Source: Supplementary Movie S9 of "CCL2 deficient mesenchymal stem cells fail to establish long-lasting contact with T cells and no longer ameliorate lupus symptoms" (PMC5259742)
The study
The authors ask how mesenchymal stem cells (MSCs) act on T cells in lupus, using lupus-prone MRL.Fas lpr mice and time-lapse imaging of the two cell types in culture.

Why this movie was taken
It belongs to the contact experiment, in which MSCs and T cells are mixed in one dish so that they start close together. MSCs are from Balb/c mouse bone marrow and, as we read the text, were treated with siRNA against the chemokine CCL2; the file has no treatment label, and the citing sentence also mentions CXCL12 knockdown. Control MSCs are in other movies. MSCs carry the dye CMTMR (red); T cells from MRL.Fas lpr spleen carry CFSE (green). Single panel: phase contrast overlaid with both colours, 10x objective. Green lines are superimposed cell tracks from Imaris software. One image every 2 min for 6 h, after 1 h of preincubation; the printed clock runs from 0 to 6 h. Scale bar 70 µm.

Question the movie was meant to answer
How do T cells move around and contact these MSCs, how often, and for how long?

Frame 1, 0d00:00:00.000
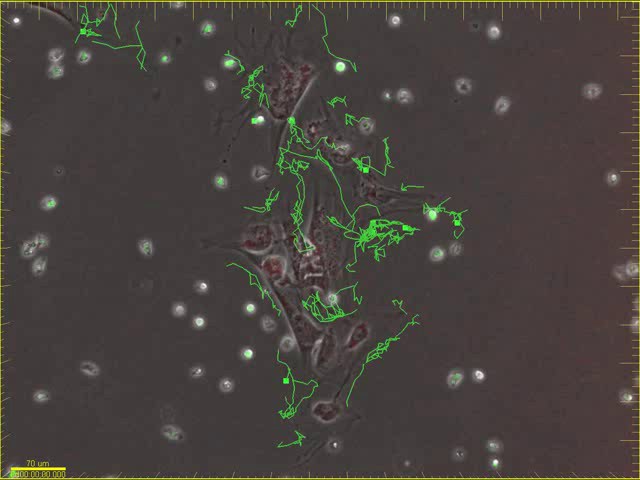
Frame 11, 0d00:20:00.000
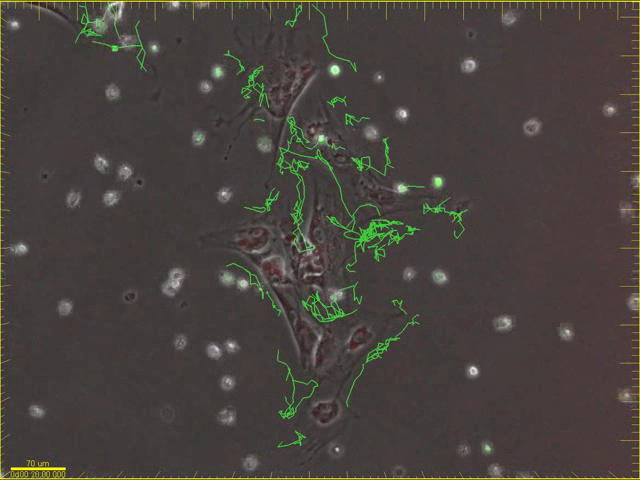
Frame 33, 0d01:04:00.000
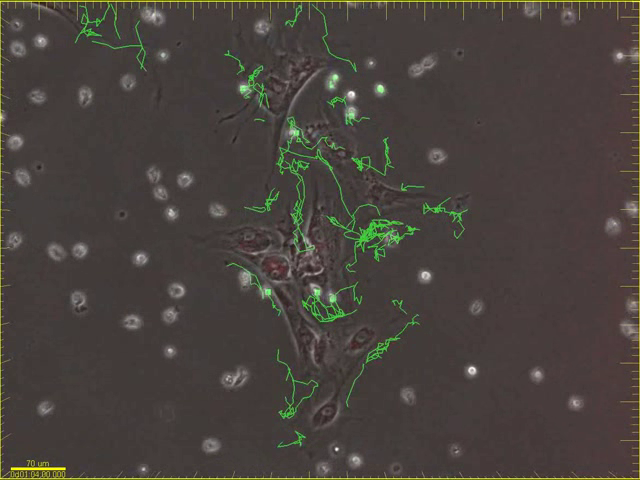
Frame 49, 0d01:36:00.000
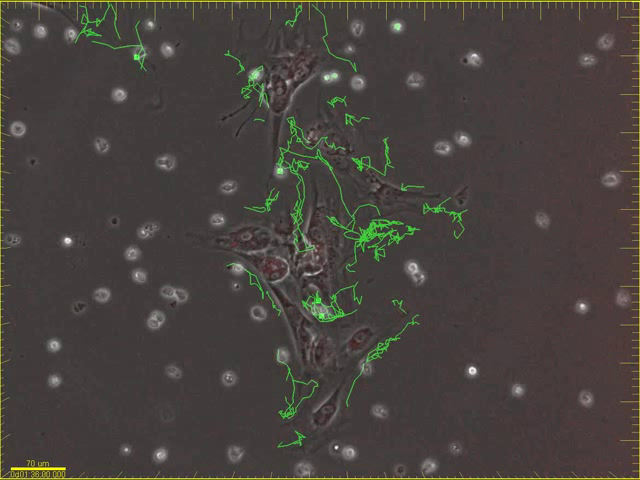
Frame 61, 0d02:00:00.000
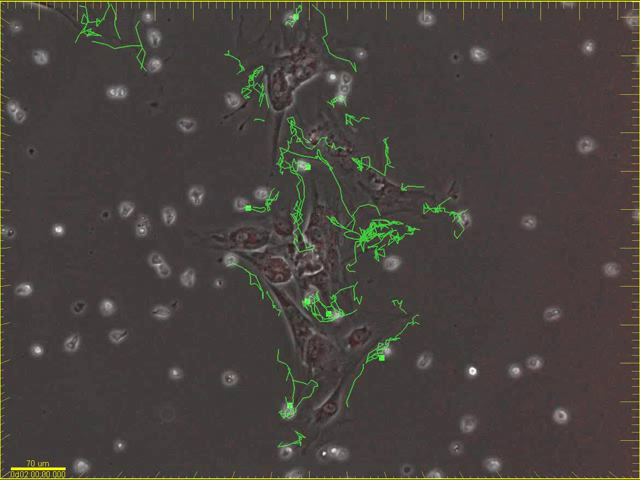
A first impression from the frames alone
A T cell appears to pick up a dark cell-sized body, carry it about 65 µm and drop it. Seen: a dark lumpy body holds one position at 0:10–0:30 (frames 6–16). A T cell lies against it at 0:40, and at 0:50 and 1:00 a T cell with dark material on or under it is seen progressively farther left. From 1:04 a similar dark body sits about 65 µm from the first site, the old site looks empty, and the body then stays put for nearly five hours. A move over about 20 min is roughly 3 µm/min, within the T-cell range. Its direction (left, slightly down) differs from the slow upward drift of loose bodies elsewhere, so flow is a poor explanation. Inference: the T cell's surface adheres strongly enough to detach a corpse or fragment, tow it and release it. The notes treat debris as fixed and mention only pausing beside it. If T cells move corpse material, they could redistribute antigen-rich debris, which would matter in lupus, but that relevance is a guess.

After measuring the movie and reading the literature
An immune cell drags a speck of debris
In one movie a crawling lymphocyte touches a resting dark particle, drags it about 67 micrometres in roughly half an hour and leaves it there; this was clear once, and at least four later touches did not carry the same particle away.

One crawling lymphocyte drags one particle in this movie; that is the size of the claim. The tests that would name the particle, the carrier and the adhesion molecules cannot be run on this file.

The first reader's observation, made from sparse stills, holds frame by frame. A small lobed dark body rests in the open dish left of the MSC island. A cell touches it at frames 17-18, and the two travel left together until the cell moves off at frames 34-36. The body ends about 67 µm away and rests there for about 4.6 h, then shifts by about 10 µm near the end as cells crowd it. Its first site is empty afterwards and its second site is empty beforehand, so two bodies have not been confused.

Flow is a poor explanation: four resting bodies moved 2-5 px over the same frames and a loose one about 8 px, against about 50 px. Some evidence goes the other way. Nearby T cells had a slight leftward bias, a loose body elsewhere moved up to 42 µm in a similar time, the load is once on the leading side, and a second cell touches at frame 30, so a hand-over or some jostling is possible. Adhesion fits best but is inferred.

Towing is not routine. At least four later encounters did not carry off the same body, so the count is 1 of at least 5. Pooled steps of dark bodies in and out of contact barely differ, though that tracker loses towed bodies. A second round body may have been carried about 50 µm, but it is hidden for one frame and drifts when free, so it is not counted. Three independent movies gave no clear case, with weak sensitivity.

The load need not be a corpse. Its dark core measures about 6 µm, and leftover depletion beads are possible. The carrier shows no clear green, so its T-cell identity rests on stated purity.

The source paper's searched passages, Fig. 6 and supplementary text do not report this. The behaviour is familiar: crawling T cells carry attached beads to their rear (PMC8058417), and Dictyostelium pick up and drag resting beads (PMC6364505). What remains new is a single natural example with a settled particle in a lymphocyte culture. It is a real but modest, new case of a known kind, and the lupus meaning remains a guess.

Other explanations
1. Flow or stage drift, about 4%: four resting bodies moved 2-5 px against about 50 px. For the rival: nearby T cells had a leftward bias of -1.2 +/- 0.35 px/frame (includes the carrier), and loose bodies can move up to 42 µm in 18 frames, so a detached body might have been helped.
2. Two different bodies, about 2%: excluded by the frame-by-frame sequence and vacant destination.
3. Pushing or jostling without adhesion, about 8%: frame 26 and the second cell at frame 30 fit it; the trailing position in most frames does not.
4. The load is a clump of leftover 2.8-µm depletion beads, about 25%: lobes are small and dark; B220+ double-negative T cells are abundant in this strain (abstract). Dead cell or fragment about 60%; other about 15%. Size and colour cannot decide.
5. The carrier is a non-T leukocyte, about 10%: no clear green seen, stated purity typically >90%.
6. The body moves by itself, about 1%: no comparable movement before or after.

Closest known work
Nearest for the cell type: PMC8058417 (opened, passages). Ligand-coated beads attach to crawling human effector T cells and are carried to the rear in about 1 min, by LFA-1 or VLA-4. Same: crawling T cell bearing a particle. Differs: engineered beads under flow.
Nearest for the behaviour: PMC6364505 (opened, passages). Dictyostelium drag stationary beads after collision, 24 of 44 collisions classed together as 55%; it names leukocytes as a prospect. Same: pick-up and towing. Differs: organism and load.
PMC3852262, PMC2806835 (abstracts only): trogocytosis, membrane transfer rather than towing. PMC4422546, PMC3467513 (abstracts only): apoptotic vesicles or microparticles in lupus, not T-cell transport.
What is left as new: one settled, unlabelled culture particle picked up and left elsewhere by a lymphocyte.

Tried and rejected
Whole-frame registration returned zero because the overlay is fixed, so resting neighbours served as drift control. A dark-spot tracker lost the body at contact; the tow therefore uses per-frame starting points placed by eye and then centroided. Pooled steps of dark bodies in contact with T cells versus free were almost the same (median 1.8 against 1.3 µm, 90th percentile 5.2 against 5.1 µm; 111 and 1127 steps): no general towing effect, though the tracker loses towed bodies. A site search found both release sites in S9 but missed the main body's start site, so its lack of firm events in S7 and S11 is weak evidence. A second tow in S9 is downgraded to suggestive, because free loose bodies reach nearly the same displacement.

